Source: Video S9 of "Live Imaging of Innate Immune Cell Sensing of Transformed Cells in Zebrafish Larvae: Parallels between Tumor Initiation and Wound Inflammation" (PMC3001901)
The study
The authors drive oncogenic human HRAS (V12RAS) in cells of the skin of living, translucent zebrafish larvae and use confocal time-lapse imaging to follow how innate immune cells behave around these transformed cells, at stages before mature adaptive immunity.

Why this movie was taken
It is part of a close-up look at individual leukocytes and transformed cells. The larva is Tg(kita:GalTA4, UAS:V12RASeGFP, fli:eGFP, LysC:DsRed); its exact age is not given. Bright green, membrane-located: V12RASeGFP in transformed cells. Pale green, cytoplasmic: fli:eGFP in myeloid leukocytes, including macrophages. Red: LysC:DsRed leukocytes, largely neutrophils. Single panel. Text and arrows are added by the authors: purple/magenta refers to a macrophage, yellow to a neutrophil. The printed clock (h:min:s) runs from about 1:00:03 to 1:27:33, roughly 13 s per frame if evenly spaced; the general methods state 1 frame/min, so the interval is unsure. What time zero means is not stated. Scale bar 16 µm.

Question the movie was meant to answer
How do leukocytes and V12RAS+ cells behave, in shape and movement, when they are close to one another?

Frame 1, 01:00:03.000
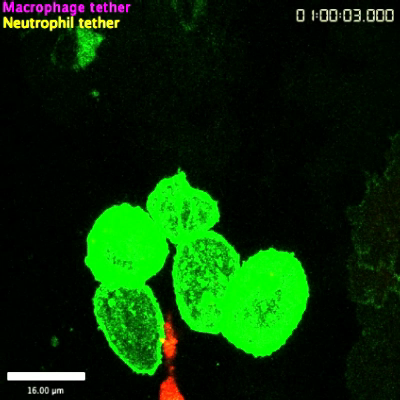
The system is larval zebrafish skin, where kita-driven Gal4 switches on V12RASeGFP in scattered cells. This oncogenic RAS stays GTP-bound and signals persistently from the membrane. In related work with an HRAS-driven zebrafish model, the transformed skin cells are mucous-secreting, like goblet cells [PMC3398414]; kita drivers also label melanocytes [PMC7226149], and this frame alone cannot tell them apart. Neutrophils and macrophages normally patrol such tissue by actin-driven crawling, following damage cues such as hydrogen peroxide and chemokines. With mature adaptive immunity absent, any surveillance here is innate, and the movie asks how these leukocytes behave once beside transformed cells.

Five or so V12RASeGFP cells, most 13–18 µm across, sit in a cluster. They are rounded or oval and touch one another, with strong signal at their edges and, in some, mottled interiors that may include internal membranes. A LysC:DsRed leukocyte, probably a neutrophil, is already in the gap between them: a slender portion lies along one transformed cell, with a small overlap of signals at the contact, and a thin neck leads back toward a larger mass. This could be one stretched cell squeezing inward or two cells in file. Overlap alone cannot show material exchange. A paler cell about 30 µm away holds its signal to one side of a round dark compartment; it could be a leukocyte or a sessile skin cell, and its marker cannot be assigned here. The authors' labels announce tethers, but one frame cannot show whether the neck is one.

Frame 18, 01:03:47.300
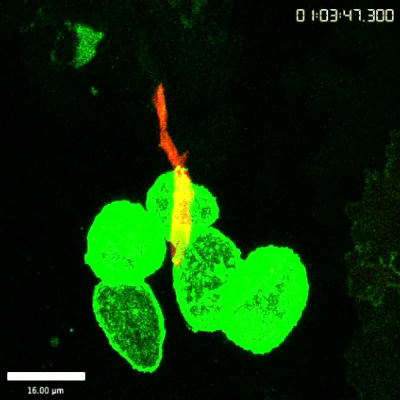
The LysC:DsRed neutrophil crawls through the transformed cluster and begins to leave it, so this is brief probing rather than engulfment. The two masses seen earlier now move as one stretched cell: a thin front extended first, and the neck behind it filled as the body followed. The front then slowed for about a minute while a side branch touched a second V12RASeGFP cell and the flank kept contact with the first. The branch withdrew, those contacts were lost, and the front advanced about 14 µm in 40 s as the rear caught up. Probably actin-driven protrusion picks the path while myosin contraction retracts the branch and rear. Its exposed front carries no obvious V12RASeGFP, and no strand trails to the contacts it left, so neither uptake nor a tether is evident.

A second leukocyte arrives from the far side. A very dim, cytoplasmic GFP-positive cell without detectable LysC:DsRed, which fits a fli:eGFP macrophage, enters view at about 01:02:28, crawls toward the cluster and reaches the neutrophil's leading tip by 01:03:34. The neutrophil's front slows sharply as they meet, which may reflect contact or simple crowding. The transformed cells largely keep their shape, and the brighter pale cell stays put.

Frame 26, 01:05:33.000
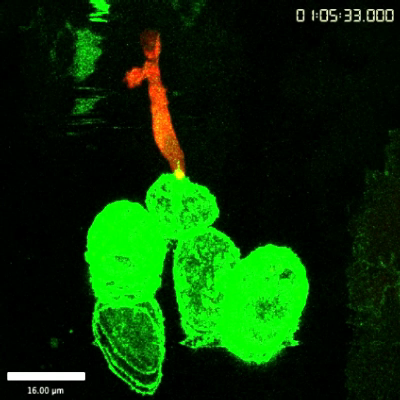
The neutrophil pulls its body off the transformed cells, but its tail stays attached at one point. For nearly a minute its front stalled while the rear crept forward about 4 µm and a small side branch formed near the cluster edge. During this stall the dim, DsRed-negative cell, probably a macrophage, slid along the neutrophil's flank in the opposite direction at about 15 µm/min, and was lost at the cluster's margin by about 01:05:06. The neutrophil's front advanced again as the two separated, so they may have impeded or sensed each other; the timing alone cannot show a cause.

The neutrophil's rear then slid roughly 10 µm in under 30 s, so the exposed body thickened and the cell shortened. This fits myosin-driven rear contraction pushing cytoplasm forward. A new side branch near the front probably samples another route.

The tapered tail now slows at the margin of the uppermost transformed cell. A compact spot of overlapping signals marks the contact, and a short V12RASeGFP-positive spike points into the tail. This could be transformed-cell membrane drawn out by adhesion, the start of a tether, which the last note found no sign of; simple overlap remains possible. The doubled outlines elsewhere are larval movement during scanning, not shape changes.

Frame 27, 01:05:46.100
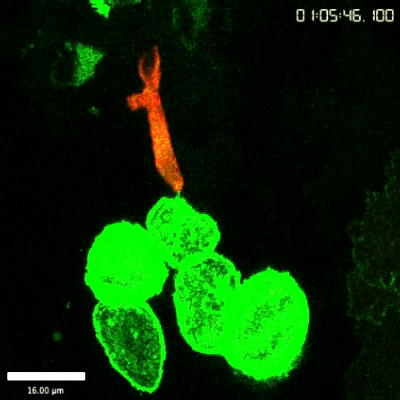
The neutrophil's tail has just come off the body of the uppermost transformed cell, but a fine V12RASeGFP-positive thread still joins the two. Tissue and leukocyte shifted together, so only relative positions count: the tail tip is about 1 µm clear of the cell's edge, and the thread spans that gap. The bright overlap spot has faded, and the thread now lies where no neutrophil signal overlaps most of it. This strengthens the tether reading over simple overlap.

The thread is probably plasma membrane drawn out by residual adhesion as the rear pulls away; a short actin-based protrusion from the transformed cell would look the same. The transformed cell shows little distortion, which suits a weak, thin link.

The neutrophil's front has opened into two slim prongs around a dark gap, probably competing protrusions, and it gained only about 1–2 µm in 13 s. The side branch persists without extending.

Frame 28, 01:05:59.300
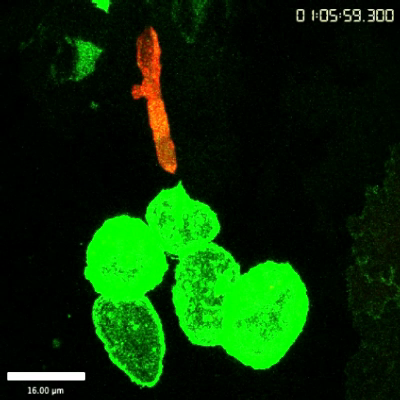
The neutrophil keeps drawing away from the transformed cell, and their link can no longer be resolved. Its tail tip, now blunt, sits about 2.5 µm from the remaining spike, and no V12RASeGFP-positive thread stands out in the gap. The thread may have thinned, left the focal plane or come away; a single frame 13 s after it was visible cannot show that the neutrophil has let go. No bright V12RASeGFP fragment stays on the tail, so transfer of membrane is not evident.

The uppermost transformed cell keeps a cone about 2 µm tall where the thread arose, broader than the thread was. Pulling probably drew the cell surface outward, and the cone has yet to relax or absorbed the recoiling thread. An actin-supported protrusion is also possible. Either way, the local distortion is now clearer than in the last note.

After allowing for the tissue shift, the neutrophil's front and rear both advanced about 2.5 µm, so it glides at constant length. Its two prongs have filled into one front and the side branch has shortened, which suggests one leading protrusion is winning.

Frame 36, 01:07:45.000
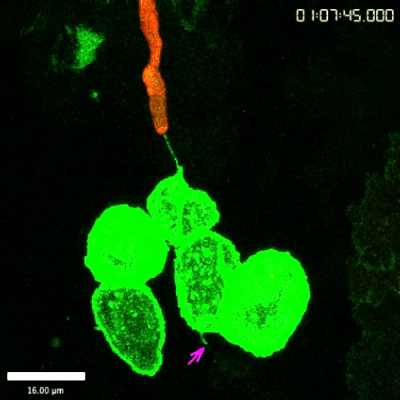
The transformed cell and neutrophil are still tethered, and the thread has grown from about 4 to 8 µm. The V12RASeGFP-positive thread became visible again within 13 s, so the link had probably only been too faint or out of plane. Most lengthening took under 40 s; then the tail nearly stopped for about a minute while the neutrophil's front part narrowed and its leading end left view. The thread is straight and probably taut, drawing membrane from the cone on the transformed cell. Such threads are usually weak, so the tail more likely paused through its own adhesion or slow contraction than because the thread held it.

A second kind of contact starts at the far pole of another, mottled transformed cell. A thin V12RASeGFP loop rises there, and at 01:06:52 a very dim, DsRed-negative cell, probably a macrophage, emerges from beneath or beside that pole. The loop collapses to a nub as the cell creeps out, then a curved process about 2 µm long points toward it, its tip no more than about 2 µm from the dim cell's edge. The authors' arrow names a macrophage here, and this cell fits. Its adhesion probably draws out the membrane, although an actin-based protrusion reaching toward it would look the same. It could be the cell lost at the cluster's other margin earlier, but its path between is hidden.

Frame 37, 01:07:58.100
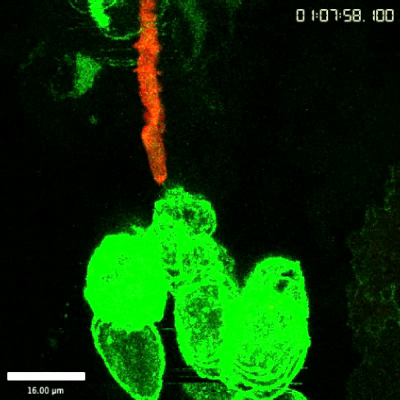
The neutrophil and transformed cells show no biological change that can be trusted over these 13 s, because the whole field lurched during the scan, through larval movement or re-centring of the view. The sessile pale cell, the background tissue and the cluster all moved the same way by different amounts, and several V12RASeGFP outlines are doubled or layered.

The neutrophil's tail therefore appears only about 2 µm from the uppermost transformed cell, although the thread had spanned 8 µm. This is not good evidence that the tail was reeled back, since recoil that large would be surprising for so weak a link. The thread is not resolved, so the tether could be intact, slack, broken or out of plane. The neutrophil remains slender, and its ragged flanks should not be read as new protrusions. The curved process on the other transformed cell is also hidden, with the dim macrophage beside it, so neither its retraction nor a loss of contact can be inferred. Bright V12RASeGFP structures appearing beside the neutrophil's forward part are probably transformed cells previously out of view.

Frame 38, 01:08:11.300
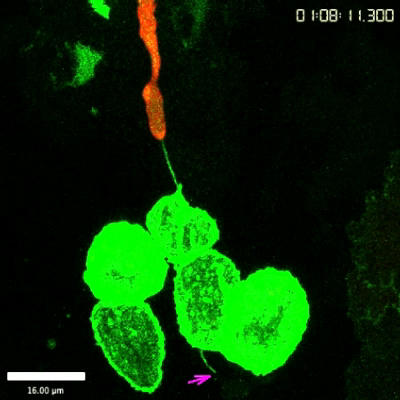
The tether held: the neutrophil and the uppermost transformed cell are still joined by a straight V12RASeGFP-positive thread, now about 10 µm long against 8 µm before the lurch. The 2 µm gap in the last frame was therefore a motion artefact, not a reeling-in. The thread still rises from a pointed cone, as expected if tension is drawing out plasma membrane, and most of it lies clear of the neutrophil. The neutrophil's rear is a smooth bulb about 12 µm long behind a narrow waist. Cytoplasm has probably pooled there while the rear lags or passes a tight spot.

The mottled transformed cell's curved process has lengthened from about 2 to 5 µm within 26 s, and its tip still abuts the edge of the dim, DsRed-negative cell, which has crept about 3 µm on beneath the neighbouring transformed cell. Tip and cell keep company as both move, which supports a macrophage drawing the process out by adhesion. Filopodial growth at this speed remains possible, and the bend suggests little tension, unlike the neutrophil's thread.

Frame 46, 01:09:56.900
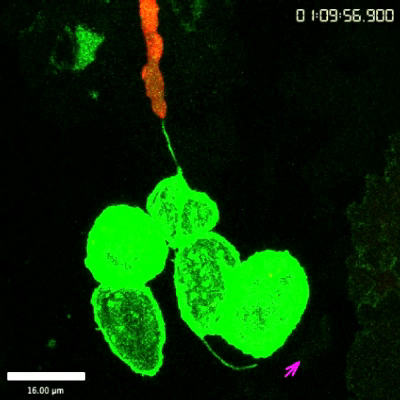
The macrophage and the mottled transformed cell have just parted after drawing out a long V12RASeGFP process. From 01:08:11 the dim, DsRed-negative cell crawled along the underside of the neighbouring transformed cell at about 10 µm/min, and the process lengthened behind it at about 9 µm/min, from 5 to roughly 16 µm by 01:09:30. Its tip stayed at or close to the macrophage's trailing edge for most of this run. That shared pace and path make a tether pulled by the macrophage the best reading; in HeLa cells, pulling on an attached filopodium also makes it grow [PMC6689027], so the process may contain actin as well as stretched membrane. By 01:09:44 a gap of about 5 µm had opened, and the tip has since slipped back to about 14 µm. The adhesion has probably failed, and no bright V12RASeGFP fragment is evident on the macrophage. The process bows clear of its neighbour and did not snap straight, so it was probably under little tension or has some internal support.

The neutrophil's tether has gained under 1 µm and bows slightly, so its tail has almost stalled and the thread is probably no longer strongly taut. The narrow waist has widened and the rear has become lumpy, so cytoplasm has probably passed forward through contraction without freeing the tail.

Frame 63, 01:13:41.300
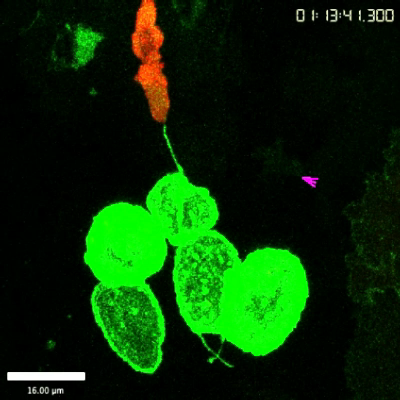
The macrophage walks away from the process it had drawn out, and the two now behave independently. The dim, DsRed-negative cell crawls round the large transformed cell at about 10 µm/min and ends roughly 35 µm from where it let go. It extends branched arms and now lies about 10 µm from the uppermost transformed cell, the one the neutrophil is tethered to. No V12RASeGFP thread follows it.

The mottled cell's released process shortens from about 14 to 10 µm in the first minute, then only slowly to 9 µm as it straightens. A bare membrane tether would usually recoil within seconds, so this slow shortening favours internal actin support. A second process appears within 80 s where the mottled and large cells meet, on a margin the macrophage had crawled past but had already left by about 20 µm. It then grows to about 5 µm, crosses the first and gains a knobbed tip. Transformed cells can therefore probably protrude without a partner at the tip, although the earlier passage may have primed this site.

The neutrophil's tether holds at about 10 µm. Its tail is stalled, slipping back just over 1 µm late on, while its body thickens and bulges, probably as cytoplasm gathers behind a front that is not advancing.

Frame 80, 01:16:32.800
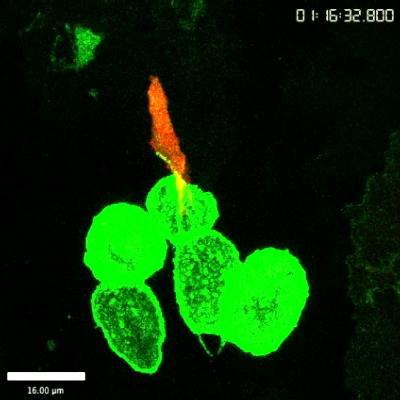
The neutrophil reverses polarity and returns to the transformed cell it was tethered to. Its stalled tail first narrows and creeps about 2 µm along the V12RASeGFP thread, then sends a slender extension beside it, covering the remaining 8 µm in under a minute. The new front then overlaps the transformed cell by about 8 µm before halting, while the old front retracts and the body thickens toward the contact. A side branch forms and withdraws on the way. The bulging described in the last note was therefore probably a prelude to this switch, with actin assembly moving to the old tail and myosin contraction to the old front. The thread slackens, kinks and lies along the neutrophil's flank, so the cell probably crawled back rather than being hauled.

The macrophage converges on the same place. The dim, DsRed-negative cell crosses the tissue to the uppermost transformed cell's flank, coming within about 1 µm of both it and the neutrophil by 01:15:40, and then fades from view over 40 s, probably by slipping over or under the transformed cell. The neutrophil began its extension while the macrophage was still roughly 10 µm off, so touch did not start the reversal. A shared chemical cue, a signal between the leukocytes, adhesion along the thread or chance could each explain it. The strong overlap does not prove uptake.

The two processes on the mottled and large cells shorten to about 5 and 3 µm, with no partner visible.

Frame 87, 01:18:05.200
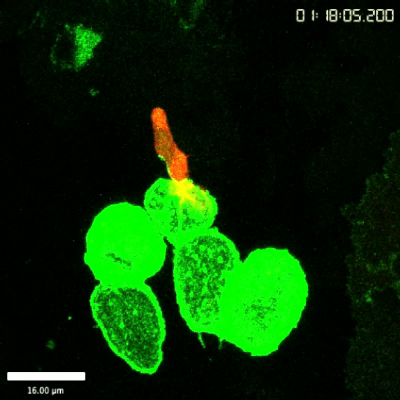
The neutrophil presses onto the transformed cell it returned to, pulling in its old front and spreading its new one over or under that cell. For about 40 s the far end hardly moves while small branches form on both flanks near the contact, so direction is still being contested. The branches then withdraw and the far end retracts about 5 µm in the next 40 s, probably as myosin contraction drives cytoplasm toward the contact.

Inside the contact, the narrow signal overlap first shortens slightly, then reaches about 10 µm deep. It next broadens and swings toward the cell's free flank, as if the front were feeling across its surface. The V12RASeGFP cell keeps its general shape, so this looks like probing rather than engulfment. The macrophage that reached this cell is no longer visible; a cell so dim would be hidden over or under the bright cluster, so it may still be close.

The thread's outer end stays almost still against the neutrophil's flank as the body slides past, which suits a slack, weakly adherent tether. The other two processes continue to shorten, to about 3 and 2 µm, with no partner visible.

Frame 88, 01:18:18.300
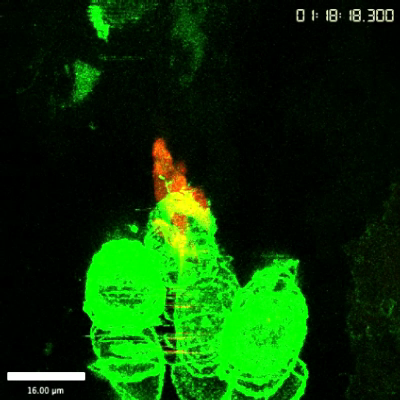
The neutrophil stays on the uppermost transformed cell, but no other biological change over these 13 s can be trusted. The sessile pale cell, the cluster and the background tissue all jumped the same way, by roughly 6–10 µm, so the larva probably moved or the view was re-centred during the scan, as in the earlier lurch. The transformed cells' doubled outlines and the pointed flap on the large one are therefore not remodelling.

The neutrophil's apparent split into several pieces, with overlap reaching deeper into the V12RASeGFP cell, is best explained by one cell captured at several positions. It does not show fragmentation, branching or engulfment. LysC:DsRed streaks beyond the contact cross the cluster as scan lines, so they do not show deeper invasion.

A short, distorted V12RASeGFP strand still lies against the neutrophil's exposed part, which suggests the slack tether persists. The two shrinking processes on the far side cannot be resolved, so their loss cannot be inferred. The bright structure beyond the pale cell probably just came into view.

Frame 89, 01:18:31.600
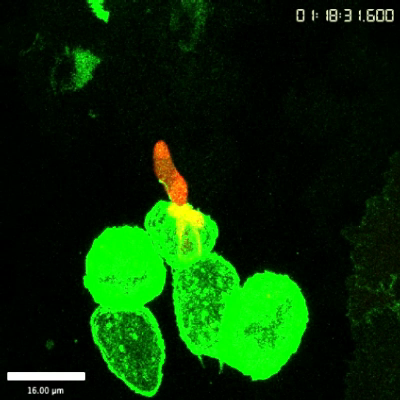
The neutrophil is one continuous cell and is still probing the uppermost transformed cell. With motion blur gone, the apparent pieces and the flap on the large V12RASeGFP cell have vanished, which supports reading them as artefacts.

The neutrophil's hidden front now forms a compact cap at the near edge, with two thin arms running to about 11–12 µm deep, almost to the junction with the mottled cell. Faint LysC:DsRed signal between the arms suggests a thin sheet with thicker rims, probably actin-driven spreading over or under the cell; two separate branches are also possible. The transformed cell keeps its rounded outline, so engulfment is still not evident.

The exposed neutrophil body is smooth and slender without obvious side branches, consistent with one dominant direction toward the contact. The slack V12RASeGFP thread persists along its flank, so the lurch did not break it. The two far-side processes also survive, each roughly 2–3 µm long, with no visible partner.

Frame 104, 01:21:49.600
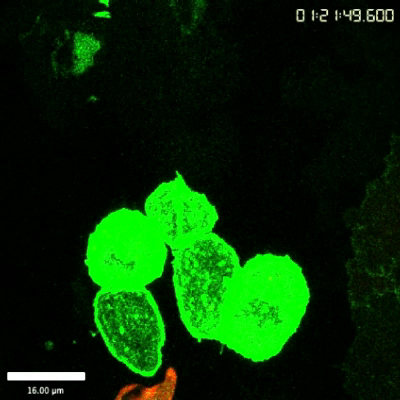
The neutrophil crosses the cluster and leaves by its opposite side. Its front slides over or under the uppermost transformed cell within 30 s, then threads a thin extension through the gap beside the mottled cell. The body stretches to about 40 µm while the rear lags. The rear then clears the cluster at about 30 µm/min before slowing, which fits protrusion finding a route and myosin contraction retrieving the back. It has apparently dropped the tether: once its rear slides past, a V12RASeGFP thread stands free on the uppermost cell's far side. It curls and shortens from about 4 µm to a 2 µm cone over roughly 90 s, slow for bare-membrane recoil, so it probably has some actin support or residual adhesion.

The left-hand round cell meanwhile shows a travelling band of ruffles and short spikes. It starts on the upper margin, moves down the outer flank and smooths out behind itself. From 01:20:43 a very dim, DsRed-negative cell emerges from beneath that flank, level with the last of the ruffles, spreads to almost 50 µm² and then slips on toward the lower oval cell. It resembles the macrophage last seen at the uppermost cell and may be the same one, having passed under the cluster. Its movement probably tugs or provokes the local protrusions.

The transformed cells keep their overall shapes, arguing against engulfment. The mottled cell's process shrinks to a nub; the large cell's persists, about 2 µm long.

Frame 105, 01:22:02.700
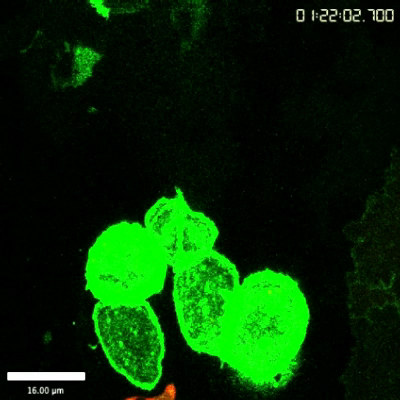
The transformed cells show no remodelling of the cluster's outer margin that can be trusted over these 13 s. The whole field shifted about 3 µm, and the granular V12RASeGFP fringe now seen along the large cell's free margin matches the fringe the same cell showed just after the lurch at 01:05:46, which was gone 13 s later. A change of depth or movement during the scan explains both better than a sheet or ruffle.

A small change on the other side is more believable. The dim macrophage has nearly slipped out of sight along the lower oval cell's outer flank, and a curled V12RASeGFP nub about 1–2 µm long stands on that flank just ahead of it. Local pulling or a short protrusion provoked by contact would fit.

The neutrophil's apparent further departure is mostly the tissue shift: relative to the cluster, its tail gained under 1 µm, so its rear remains slow after the rapid exit. The uppermost cell keeps its cone of about 2 µm, which suits some internal support or local adhesion. The sessile pale cell moves only with the tissue.

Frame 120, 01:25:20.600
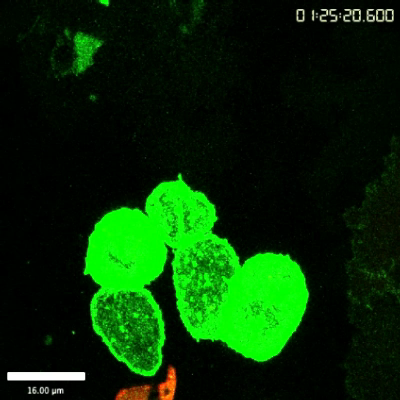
The neutrophil has paused just outside the cluster and is probably sampling a way back. It first gathered into a compact, lumpy body near the lower oval transformed cell. It then pushed a slender extension back along that cell's end, advancing about 4–5 µm within 26 s, before withdrawing about 2 µm over the next 40 s. This fits a brief burst of actin assembly at the former rear that has not become a full polarity reversal. A local cue or spontaneous protrusion could trigger it, and the cell's other end is out of view.

The left-hand round cell puts out a V12RASeGFP thread about 4 µm long by 01:22:29, on the flank the dim macrophage had just crossed and pointing the way it went. No partner is visible at its tip by then, and it shrinks over about 2–3 minutes to a nub. It may be a trailing tether left by that contact or a protrusion provoked by it; the macrophage itself is no longer visible.

The other protrusions relax too. The uppermost cell's cone thins to a spike just over 1 µm long, and the large cell's process is nearly gone. The large cell's margin stays smooth, and the sessile pale cell does not move.

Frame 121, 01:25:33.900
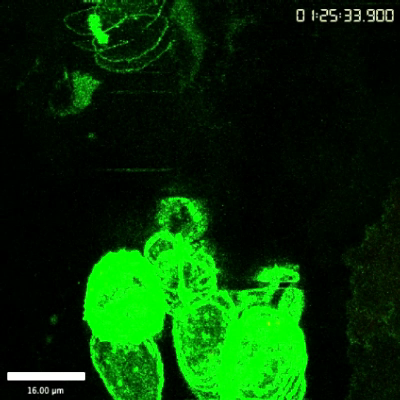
The transformed cells and leukocytes show no biological change that can be trusted over these 13 s, because the larva probably moved, or the view was re-centred, during the scan. The sessile pale cell, the cluster and the background tissue all shift the same way by about 8 µm. The ring above the uppermost V12RASeGFP cell and the flap and bands on the large cell are therefore probably the same cells caught at several positions or depths, not blebs, ruffles or division.

The neutrophil has not necessarily departed: the shift alone would carry its tip just out of view. With no LysC:DsRed signal in the gap between the transformed cells, it has probably not made a rapid re-entry, but its pause or return cannot be followed.

The uppermost cell's short spike is hidden, so its loss cannot be inferred. The bright body and looping strands beyond the pale cell probably belong to a structure newly brought into view; their repeated, parallel curves suggest motion-distorted edges rather than new tethers.

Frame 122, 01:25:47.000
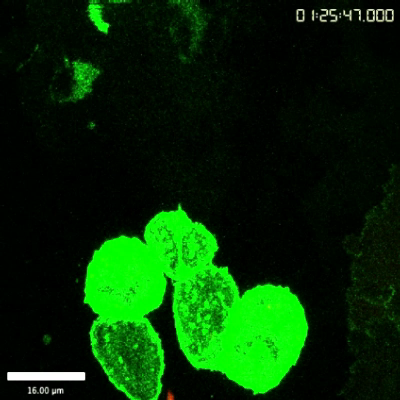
The transformed cells have not remodelled, and the neutrophil is still beside them. With motion blur gone, the ring above the uppermost V12RASeGFP cell and the flap and bands on the large cell have vanished, leaving smooth, closed outlines. This supports the view that they were scanning artefacts. The looping strands beyond the sessile pale cell have also disappeared, so they were not new tethers.

The neutrophil's LysC:DsRed-positive tip is back in view close to the end of the lower oval cell. The pale cell and the cluster shifted together by about 2–3 µm, enough to uncover the tip without any crawling, so neither advance nor retreat can be claimed. No LysC:DsRed-positive extension enters the gap between the transformed cells, so it has not visibly re-entered the cluster.

The uppermost cell's short spike, over 1 µm long, survives, as does a small corner on the mottled cell. Their persistence suits slight actin support or local adhesion. The dim, crawling macrophage is not visible, though it could be hidden by the cluster or lie outside the view.

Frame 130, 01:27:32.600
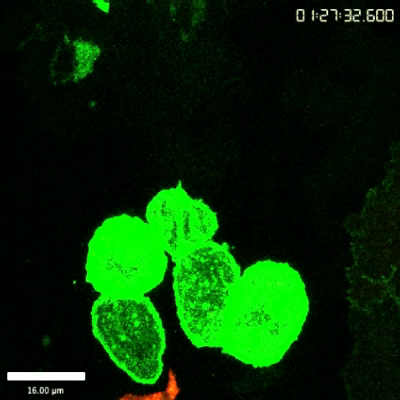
The neutrophil is still sampling the cluster's edge, and its burst of protrusion resumes without becoming a re-entry. Relative to the lower oval transformed cell, its tip draws back about 2 µm over the first 80 s, then advances again by a similar amount in the last 26 s. Alternating actin assembly and retraction would explain this. Tissue drift of about 5 µm uncovers more of the LysC:DsRed-positive body, so its apparent enlargement is not all spreading.

A macrophage patrols the same margin again. From about 01:26:40 a dim, DsRed-negative cell like the earlier one appears a few micrometres from the neutrophil's tip and crawls along the free margin of the mottled and large transformed cells, about 10 µm in 50 s, ending against the large cell. This is where the long process was drawn out earlier, yet no V12RASeGFP thread forms this time, so contact does not always leave a tether. It could be the same cell returning or another one.

The mottled cell's small corner, on its opposite flank, becomes a ragged, knobbed projection about 1–2 µm long in the last 40 s. With no visible partner, it is probably a local actin-based protrusion or small bleb. The uppermost cell's spike persists with little net change.

By the end of the movie, the transformed cells remain whole after repeated probing: leukocytes have touched, tethered and crossed them without visible engulfment.

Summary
Kita-driven V12RASeGFP marks a cluster of transformed skin cells, which a LysC:DsRed leukocyte, probably a neutrophil, and at least one very dim, DsRed-negative cell, which fits a fli:eGFP macrophage, repeatedly visit. The neutrophil crawls by extending a front, probably through actin assembly, and retracting its rear, probably by myosin contraction. It threads through the cluster from 01:00:03, meets a dim macrophage at its front at 01:03:34, and pulls off the uppermost cell at about 01:05:46, leaving a V12RASeGFP-positive thread that reaches about 10 µm by 01:08:11. It stalls, reverses along the slackening thread and is back on the same cell by 01:15:40. It then crosses the cluster, drops the tether, exits by 01:21:50 and samples the edge until 01:27:33. A dim macrophage emerges beside the mottled transformed cell at 01:06:52, draws out a process of roughly 16 µm by 01:09:30 and lets go. It walks round the cluster to the uppermost cell by 01:15:40 and disappears there. A similar dim cell crosses the left-hand round cell, which ruffles, at 01:20:43–01:22:03, and one patrols beneath the mottled and large cells at the end. The transformed cells keep their overall shape and none is visibly engulfed.

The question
Largely answered for this one cluster. The neutrophil stretches, squeezes past transformed cells, stays linked to one by a thin thread (01:07:45), returns to it (01:16:33) and leaves (01:21:50). The macrophage is dim and branched and crawls round the cluster margin at about 10 µm/min. One process on the mottled cell lengthens at its pace, with its tip at or close to it, until they part at about 01:09:44. The transformed cells stay rounded but carry local, dynamic protrusions, several where a leukocyte touches or has just passed. Whether leukocytes pull these out or the transformed cells extend them is not settled. Signal overlap cannot separate crawling over or under a cell from exchange or uptake, and the macrophage is invisible against the bright cluster, so whether one or several took part is unknown. One neutrophil over 27 minutes, without normal cells for comparison, cannot show that this behaviour is specific to RAS.

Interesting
1. The uppermost cell already bears a small spike at 01:00:03, where the neutrophil's thread later arises, and keeps one at 01:27:33. The tether may therefore grow from a pre-existing protrusion rather than from smooth membrane; an earlier visit could also have left the spike. Moderate confidence. Test: image actin with LifeAct before and during contact.

2. The neutrophil reverses along its tether (01:13:41–01:16:33) while the macrophage converges on the same transformed cell. The reversal begins with the macrophage still about 10 µm away, so contact did not start it; a shared chemical cue, signalling between the leukocytes, adhesion along the thread or chance remain possible. Low confidence, from one event. Test: cut the thread by laser, remove macrophages and image PI3K or actin reporters.

3. The process drawn out beside the macrophage shortens over minutes after they part, and the left-hand round cell ruffles and then extends a thread where a dim cell passes. Contact may trigger or pull protrusions that then hold themselves up, perhaps with actin. A second process at 01:10–01:11 and the knob at the end arose with no partner visible, so contact is not always needed. Moderate confidence for internal support, low for a RAS cause. Test: compare control membrane-eGFP cells, macrophage-depleted larvae and brightly labelled macrophages.

